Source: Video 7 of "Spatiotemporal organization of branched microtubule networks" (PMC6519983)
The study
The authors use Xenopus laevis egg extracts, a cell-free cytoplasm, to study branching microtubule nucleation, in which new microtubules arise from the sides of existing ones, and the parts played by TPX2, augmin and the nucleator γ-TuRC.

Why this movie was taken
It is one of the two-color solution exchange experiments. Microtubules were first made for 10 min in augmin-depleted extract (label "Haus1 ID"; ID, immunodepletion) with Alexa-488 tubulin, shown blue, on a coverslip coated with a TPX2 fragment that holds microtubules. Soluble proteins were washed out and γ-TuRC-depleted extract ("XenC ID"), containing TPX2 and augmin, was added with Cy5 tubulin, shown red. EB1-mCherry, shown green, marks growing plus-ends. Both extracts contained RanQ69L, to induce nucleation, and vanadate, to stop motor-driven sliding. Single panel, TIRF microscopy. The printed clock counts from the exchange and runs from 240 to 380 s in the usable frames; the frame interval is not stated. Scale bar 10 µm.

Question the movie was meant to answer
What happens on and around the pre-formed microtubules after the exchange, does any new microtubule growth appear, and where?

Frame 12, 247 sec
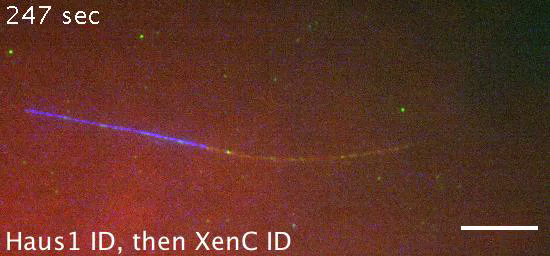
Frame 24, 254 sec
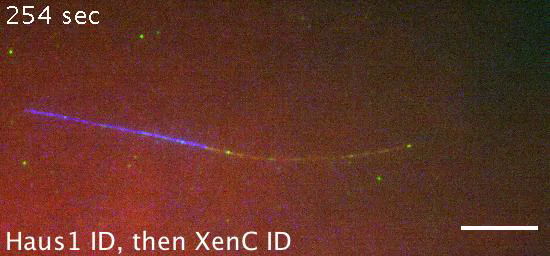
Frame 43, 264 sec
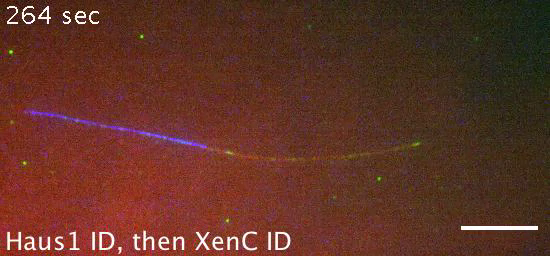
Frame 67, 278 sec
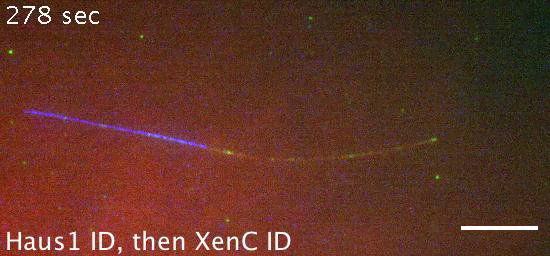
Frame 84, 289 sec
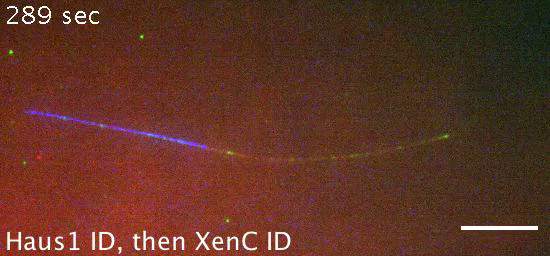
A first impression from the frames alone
The plus end twice loses nearly all EB1, pauses, and resumes growth without catastrophe. Seen: tip EB1 drops to about lattice level at 247 s and again at 338-348 s. The end hardly advances, shows no clear shortening, then regains EB1 and its former speed by 264 s and 366 s. Established knowledge: EB1 marks the GTP-like cap, and cap loss usually leads to shrinkage. Inference: something else may hold the nearly bare end, such as TPX2, a rescue factor, or anchoring to the coated surface; or a small GTP-like cap remains below detection. The second pause is long, with one small step at 352 s, which makes brief tracking noise a weak explanation. A tip lifting out of the TIRF field is the main alternative.

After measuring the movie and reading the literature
Microtubule ends pause, dim, then grow again
A growing microtubule end stalled for about half a minute, lost most of the protein that marks growing ends, showed no large shrinkage and then grew on, an already known kind of pause that recurs in the paper's other movies.

What cannot be tested comes first. No epifluorescence exists to show the tip leaving the TIRF field, no stabilising factor was imaged in this movie or removed, and shrinkage of about 1 µm or less is at the detection limit. The cause of the stalls is therefore untested.

What is seen: one end grew at 10.9 µm/min, slowed to 2.6 between 331 and 362 s, and resumed at 11.6. Tip EB1 above lattice fell from about 40 to 6-8 and returned to 25. A planted shrinkage of 1.5 µm would nearly always have been caught; 3-frame averages of the real end show none, although one single-frame fit lies 0.8 µm back. 'Bare' is too strong, since weak EB1 remains at 352-362 s. The earlier stall is weaker: one image precedes it, and EB1 nears lattice level in one image only.

Continuous growth above the TIRF field fits the second stall poorly. It predicts a gain of 6.4 µm, and the end gained 1.5. Cy5 behind the tip did not dip and recover, and focus was steady.

Across three movies I followed six stalls on four microtubules, chosen by eye. Five of six resumed; the sixth stopped at a crossing microtubule for the rest of its panel. EB1 fell to within two standard errors of lattice in two of six. In Video 8 one end stalled at 265-305 s (1.8 µm/min) and 435-500 s (0.6), then resumed at 7.9 and 6.8. It was already slow from 240 s, and EB1 flickered back in mid-stall. In Video 6 one end slowed from 6.6 to 3.2 µm/min and returned to 7.6. Apparent retreats of about 1 µm during stalls keep brief shrinkage and rescue alive as the main rival.

TPX2 was visible only in Video 8. It did not rise at the stalled tip in either stall, but it was higher 0.8-3.2 µm behind the tip than in growth. Tip-bound TPX2 thus looks unnecessary on that one microtubule, while TPX2 on the nearby lattice stays open.

The simplest reading is an ordinary pause or very slow growth. The source paper says EB1 spots vanish on pause or catastrophe and bridges the gaps. Purified systems show pauses up to about 60 s with weak EB (CLASP TOG2) and pauses recognised by EB loss (KIF21B). Little is left as new.

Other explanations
1) Undetected short shrinkage and rescue (about 20%): shrinkage of 0.5 µm is nearly invisible and 1 µm is missed in 25-37% of trials; apparent retreats of about 1 µm are seen on three MTs.
2) Tip above the TIRF field while growing on (about 5% for the second stall, 10% for the first). Against: growth at 10.9 µm/min over 331-366 s would give about 6.4 µm; the end reappears 1.5 µm on and moves continuously. Cy5 just behind the tip is 5.9 in the stall and 5.3 after, no dip and return. For: it was 8.0 before the stall, possibly bleaching or comet bleed-through. No epifluorescence exists to settle it, and a pause with a lift is not excluded.
3) Focus or global EB1 loss (about 2%): blue MT and fixed spot are steady.
4) TPX2 or the surface TPX2 fragment is what holds the end (about 10%, open). At the tip in Video 8, TPX2 minus background is 3.4±2.0 (first stall) and -2.1±1.2 (second), no higher than in growth (2.1±1.6), so there is no gain at the stalled tip. But 0.8-3.2 µm behind it, TPX2 is 11.5±2.6 and 10.0±1.5 in the stalls against 4.7±1.5 in growth; lattice ageing explains this, yet it could limit shrinkage. The coating is described for the exchange assay only; its absence in Video 8 is inferred.
5) Obstacle: plausible for the upper Video 6 MT, which stops at a crossing MT; none is visible in the main movie.

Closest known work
NEAREST: PMC6035287 (opened, passages; CLASP/TOG2, 2018): TOG2-S with EB3ΔTail gives pauses or very slow growth up to about 60 s with some weak EB at the tip, suggesting a short stabilising cap. Same kinetics; purified, factor known.
PMC6519983 (opened, source): EB1 vanishes in pause or catastrophe, gaps bridged; EB1 in the pause not measured in the passages read.
PMC5383399 (opened, passages; KIF21B, 2017): pausing or very slow growth recognised by loss of mCherry-EB3, same caveat about unresolved short shrinkage; motor-induced, purified.
PMC4829430 (opened, passages; EB cap size, 2016): after tubulin washout ends last seconds, shrinking slowly, before catastrophe; no resumption.
LEFT AS NEW: only single-MT numbers in egg extract, including no TPX2 gain at a stalled tip (2 of 2 stalls, one MT).

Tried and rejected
The claim that stalled tips lack TPX2 was narrowed: TPX2 is raised just behind the tip and growing tips lack it too. 'Nearly bare' was narrowed: 4 of 6 stalls keep clear tip EB1 on average, and in Video 8 it returns to 28.1±1.5 above lattice at 465-475 s in mid-stall. The first Video 8 path missed the MT and the first tracking caught the label; both redone. The first main path was about 26 px off, replaced. Video 1 was not measured; the left mother in Video 6 was too crowded.

